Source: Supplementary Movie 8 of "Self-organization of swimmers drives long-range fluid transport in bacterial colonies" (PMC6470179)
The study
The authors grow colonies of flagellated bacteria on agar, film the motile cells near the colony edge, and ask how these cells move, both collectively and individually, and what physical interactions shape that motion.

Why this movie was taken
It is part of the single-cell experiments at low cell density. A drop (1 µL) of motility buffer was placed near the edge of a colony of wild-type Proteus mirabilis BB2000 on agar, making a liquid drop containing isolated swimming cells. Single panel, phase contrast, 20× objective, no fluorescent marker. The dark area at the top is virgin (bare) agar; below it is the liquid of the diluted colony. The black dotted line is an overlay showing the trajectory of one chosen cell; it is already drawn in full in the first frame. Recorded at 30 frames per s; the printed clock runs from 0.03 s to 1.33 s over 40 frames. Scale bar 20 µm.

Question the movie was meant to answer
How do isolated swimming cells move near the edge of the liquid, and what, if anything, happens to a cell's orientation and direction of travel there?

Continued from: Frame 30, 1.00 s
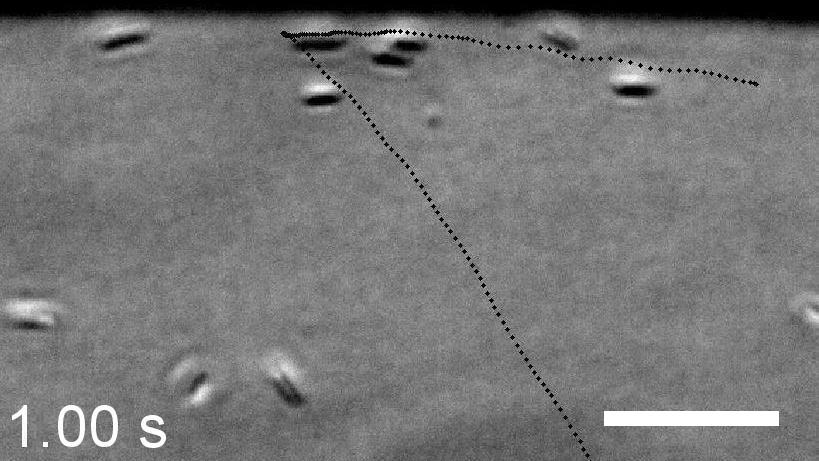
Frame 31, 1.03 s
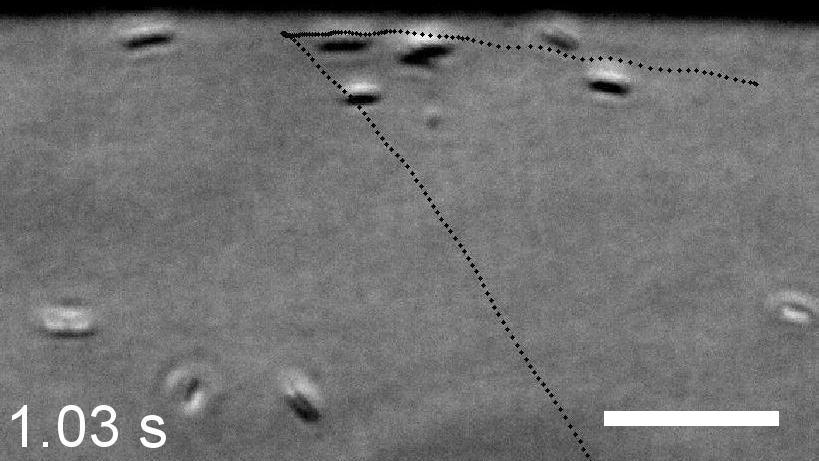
The tracked cell keeps swimming along the rim at near its approach speed, about 3 µm this frame, even though its neighbour is now pressed against its deeper-liquid side. The two dark bodies merge into one slanted shape, probably touching or overlapping in projection. The pair advances together, and neither cell stops or is visibly pushed aside. The tracked body seems to tip slightly, leading end rimward, but the overlap makes wobble, contact torque and flow coupling inseparable.

Rim followers about 3 µm inside cover 2.6-2.8 µm, whereas the one about 9 µm inside makes 4.6 µm, again hinting at wedge drag alongside cell-to-cell variation.

The opposite-going swimmer tilts 10-15° again, leading end rimward, while travelling almost parallel, so the flattening I considered as possible edge alignment looks more like wobble. A bulk swimmer roughly 34 µm inside also runs nearly parallel to the rim, showing that parallel travel alone is not proof of an edge effect. The pinned cell stays put, and the oblique swimmer continues inward.

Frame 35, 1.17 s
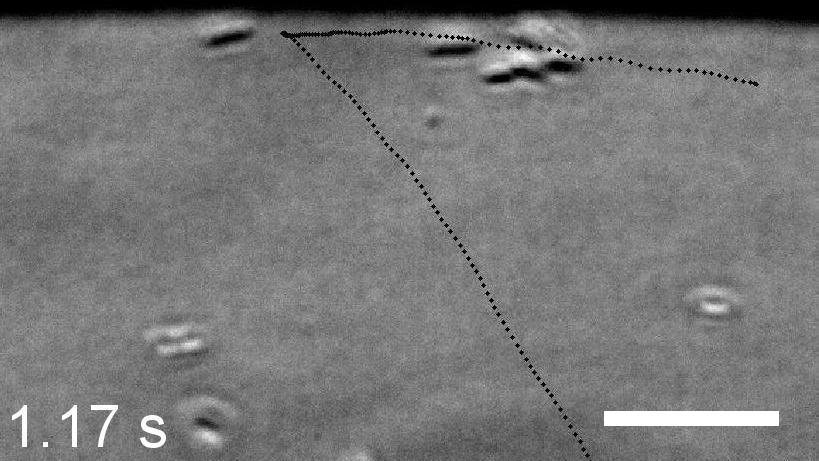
The tracked cell keeps a full-speed, nearly rim-parallel course through its first head-on encounter since turning, so the edge's redirection lasts. Following it by continuity through the crowd, I estimate 14-15 µm of travel, at least its approach speed. It drifts inward to roughly 5 µm from the rim, fastest as the two cells pass, so contact or flow from the oncoming cell may add a push. It is probably leaving the most resistive part of the wedge and is not held at a fixed depth.

The neighbour separates into a distinct body and falls a little behind, so the merged shape was brief contact or overlap, not lasting attachment. The opposite-going swimmer tilts rimward by 20-25°, meets the tracked cell almost nose to nose, then slips past on its rimward side. It is now about 2.5-3 µm from the edge, beside the pinned cell and past the tracked cell, so neither reversed the other. The three dark bodies in a row on the deeper side are the tracked cell, the neighbour and the quick follower, which has swum in from deeper liquid and points rimward.

The other rim followers also hold their heading, while the pinned cell stays put beneath overlapping halos. In the bulk, two swimmers over 30 µm inside travel in opposite directions, both nearly parallel to the rim, again showing no shared current.

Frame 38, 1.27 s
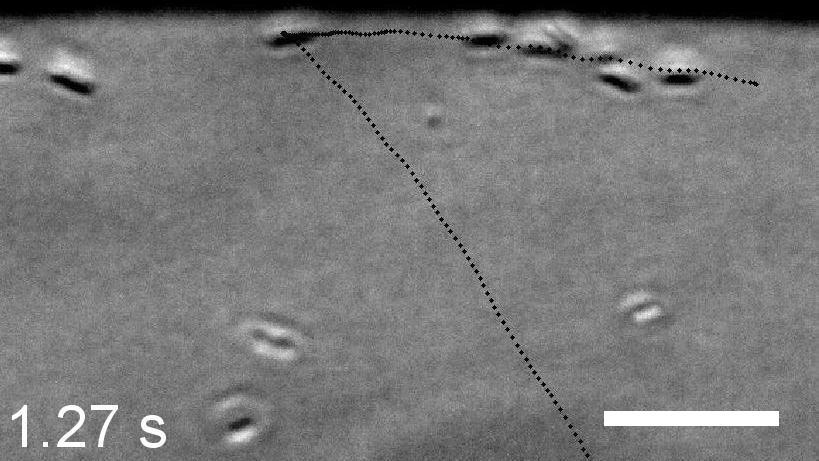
The tracked cell comes out of the head-on crowd with its new heading intact and its propulsion fully restored. It covers about 13-14 µm, roughly 4.5 µm per frame against 3-4 on its approach, so neither the pivot nor the encounter has lasting cost. Its body stays nearly parallel to the rim while its path slants inward to about 6.5 µm from it. The edge has therefore redirected the cell without trapping it at the contact line.

The former neighbour, behind it, falls further back at about 3.5 µm per frame and tilts inward. The quick follower crosses behind that cell toward the rim and shows only faintly beside the tracked cell's wake, under halos, at about 4.5 µm inside. The opposite-going swimmer emerges beyond the pinned cell, aligned only 2-3 µm from the edge, after slowing to about 1.5 µm per frame, roughly half its earlier pace. Its slowing on entering the thin margin fits strong drag there, though it was also passing other cells.

Another rim follower passes the tracked cell's pivot site at about 2.3 µm per frame without stalling. Arrival angle thus probably matters more than a sticky spot. Two newcomers enter along the rim, one slanting inward, while bulk swimmers still cross in opposite directions.

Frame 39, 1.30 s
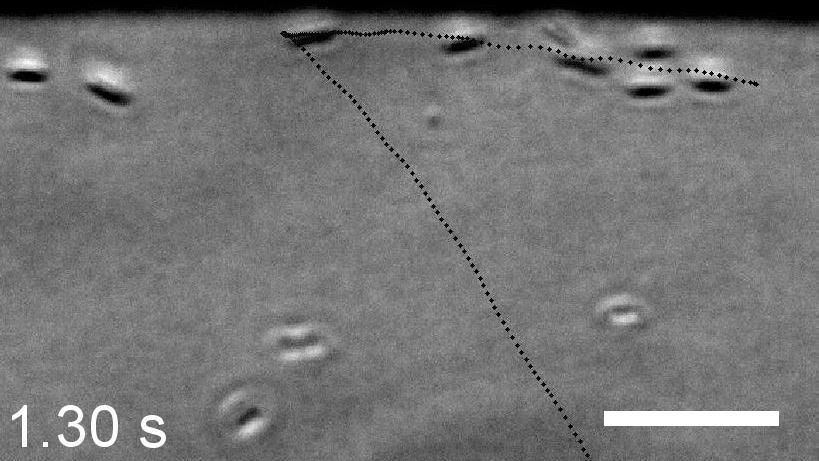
The tracked cell keeps swimming along its redirected course after leaving the wedge, now with open liquid ahead. It covers about 3.7 µm, slower than its recent average but not below its approach pace. It lies nearly parallel to the edge and drifts to about 7 µm inside, so the rim has reset its heading without holding it at a fixed depth.

The former neighbour behind it swings from 15-25° oblique to almost parallel while still slanting inward, more like body wobble than steering. The quick follower is clear of the halos and runs parallel about 4 µm from the edge: having started deeper than the others, it has settled nearer the rim while the tracked cell and its neighbour moved inward. Rim swimmers therefore exchange depths rather than keep fixed lanes.

The long follower pulls clear of the pinned cell, which stays put. The opposite-going swimmer tips its leading end inward but keeps travelling along the rim, at 2-3 µm per frame, and bulk swimmers still move in opposite directions. Flagellar thrust, rather than flow, continues to set the direction of travel.

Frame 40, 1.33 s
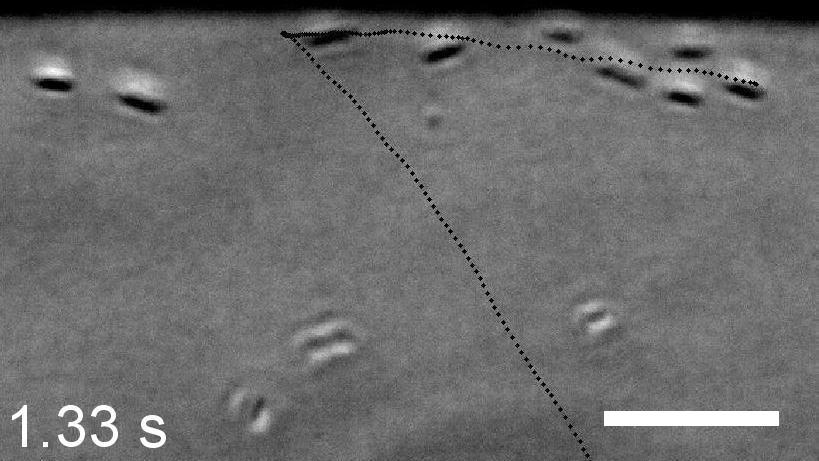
The tracked cell is still being driven along its redirected course. It covers about 4 µm, at or slightly above its approach pace, and reaches about 8 µm inside the rim as its body tips about 15° inward. That tilt matches its drifting path and could be wobble or a true turn back into deeper liquid, so the edge's grip is probably short-ranged and temporary.

Two followers also point inward, while the cell about 4 µm from the edge stays parallel; all three cover roughly 4-4.5 µm. The cell at the tracked cell's pivot site, roughly 2.5 µm from the edge, makes only about 2 µm, so strong drag is probably confined to the last few micrometres, as suspected. The pinned cell stays put, nearly parallel. The opposite-going swimmer now slants inward, and bulk cells still cross both ways without a shared current.

Overall, this cell stalled at the contact line, pivoted and ran along the edge with its sideways motion reversed. Surface tension with continued thrust is a plausible cause, but neither force was measured here.

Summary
Each *Proteus* cell swims by its own flagellar thrust in a thin film that probably narrows to a wedge at the bare agar. Bulk cells cross in different directions, so no shared current carries them. The tracked cell swam obliquely toward the rim in a nearly straight run, at about 3-4 µm per frame (0.03-0.53 s). Its path bent only about 10°, with no strong turning until its front was within about 2 µm of the contact line. It stalled there from about 0.57 s, was already pivoting by 0.63-0.67 s, passed through perpendicular near 0.67 s and slanted the other way by 0.80 s. It crept off while flattening (0.87-0.93 s), regained near-approach speed by 1.00 s and passed an oncoming cell with its heading intact. By 1.33 s it had drifted about 8 µm inside the rim. Capillary confinement of the front plus continued thrust could supply the torque, but neither was measured. The printed clock implies speeds above 100 µm/s, unusually fast, so per-frame distances are safer than absolute speeds.

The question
Isolated cells swim freely until very near the edge. The tracked cell then stopped, rotated almost on the spot with the same end facing the rim, and left nearly parallel to it, with its along-edge motion reversed. This was not a mirror-like bounce, which would have preserved that component. The approach (0.03-0.53 s), stall and start of the pivot (0.57-0.67 s), reversed slant (0.70-0.80 s) and alignment (0.87-1.00 s) show this clearly for one cell. The paper's companion movies show the same forward pivot by one *E. coli* cell, whose labelled flagella trail behind it throughout, and one *B. subtilis* cell. Other rim cells here mostly swam parallel without stalling, although their bodies rocked. The movie therefore answers only partly: it cannot establish how often cells turn this way, what force turns them, or how long the redirection lasts.

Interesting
1. Rim traffic looks uneven. About seven other rim swimmers went the way the tracked cell finally went, and about two went the opposite way. The tracked cell turned right as it faced the rim, as did the *E. coli* and *B. subtilis* cells in the companion movies, and the outermost layer in the companion movie of a dense *P. mirabilis* colony flows the same way along its edge. Flagellar handedness near surfaces could bias turning. Confidence is moderate: three single turns and few rim cells, with unknown viewing orientation. Test: score many edge encounters by incidence angle, with known image orientation.

2. The slow ring-like bulk cell swam a near-complete counterclockwise loop, as displayed, 10-12 µm across in about 25 frames, and began another, while two sharper-looking bulk cells bent gently clockwise. In other work, *E. coli* circles clockwise near a no-slip wall and counterclockwise near a slippery or air surface (PMC5822344, PMC4438609). The cells may therefore be following different surfaces of the film. I am confident of the loop, not of the surface. Test: record focal depth with each track.

3. One rim cell stayed put while its body angle fluctuated, even with no neighbour alongside. It may be capillary-trapped with active flagella, or simply attached or non-motile. I am confident it stayed, not why. Test: label flagella, or add liquid and see whether it swims off.

4. A later cell passed the pivot site slowly, at about 2 µm per frame, but without stalling. Arrival angle may matter more than a sticky spot. Confidence is moderate. Test: relate stall time to angle, film thickness and surfactant.

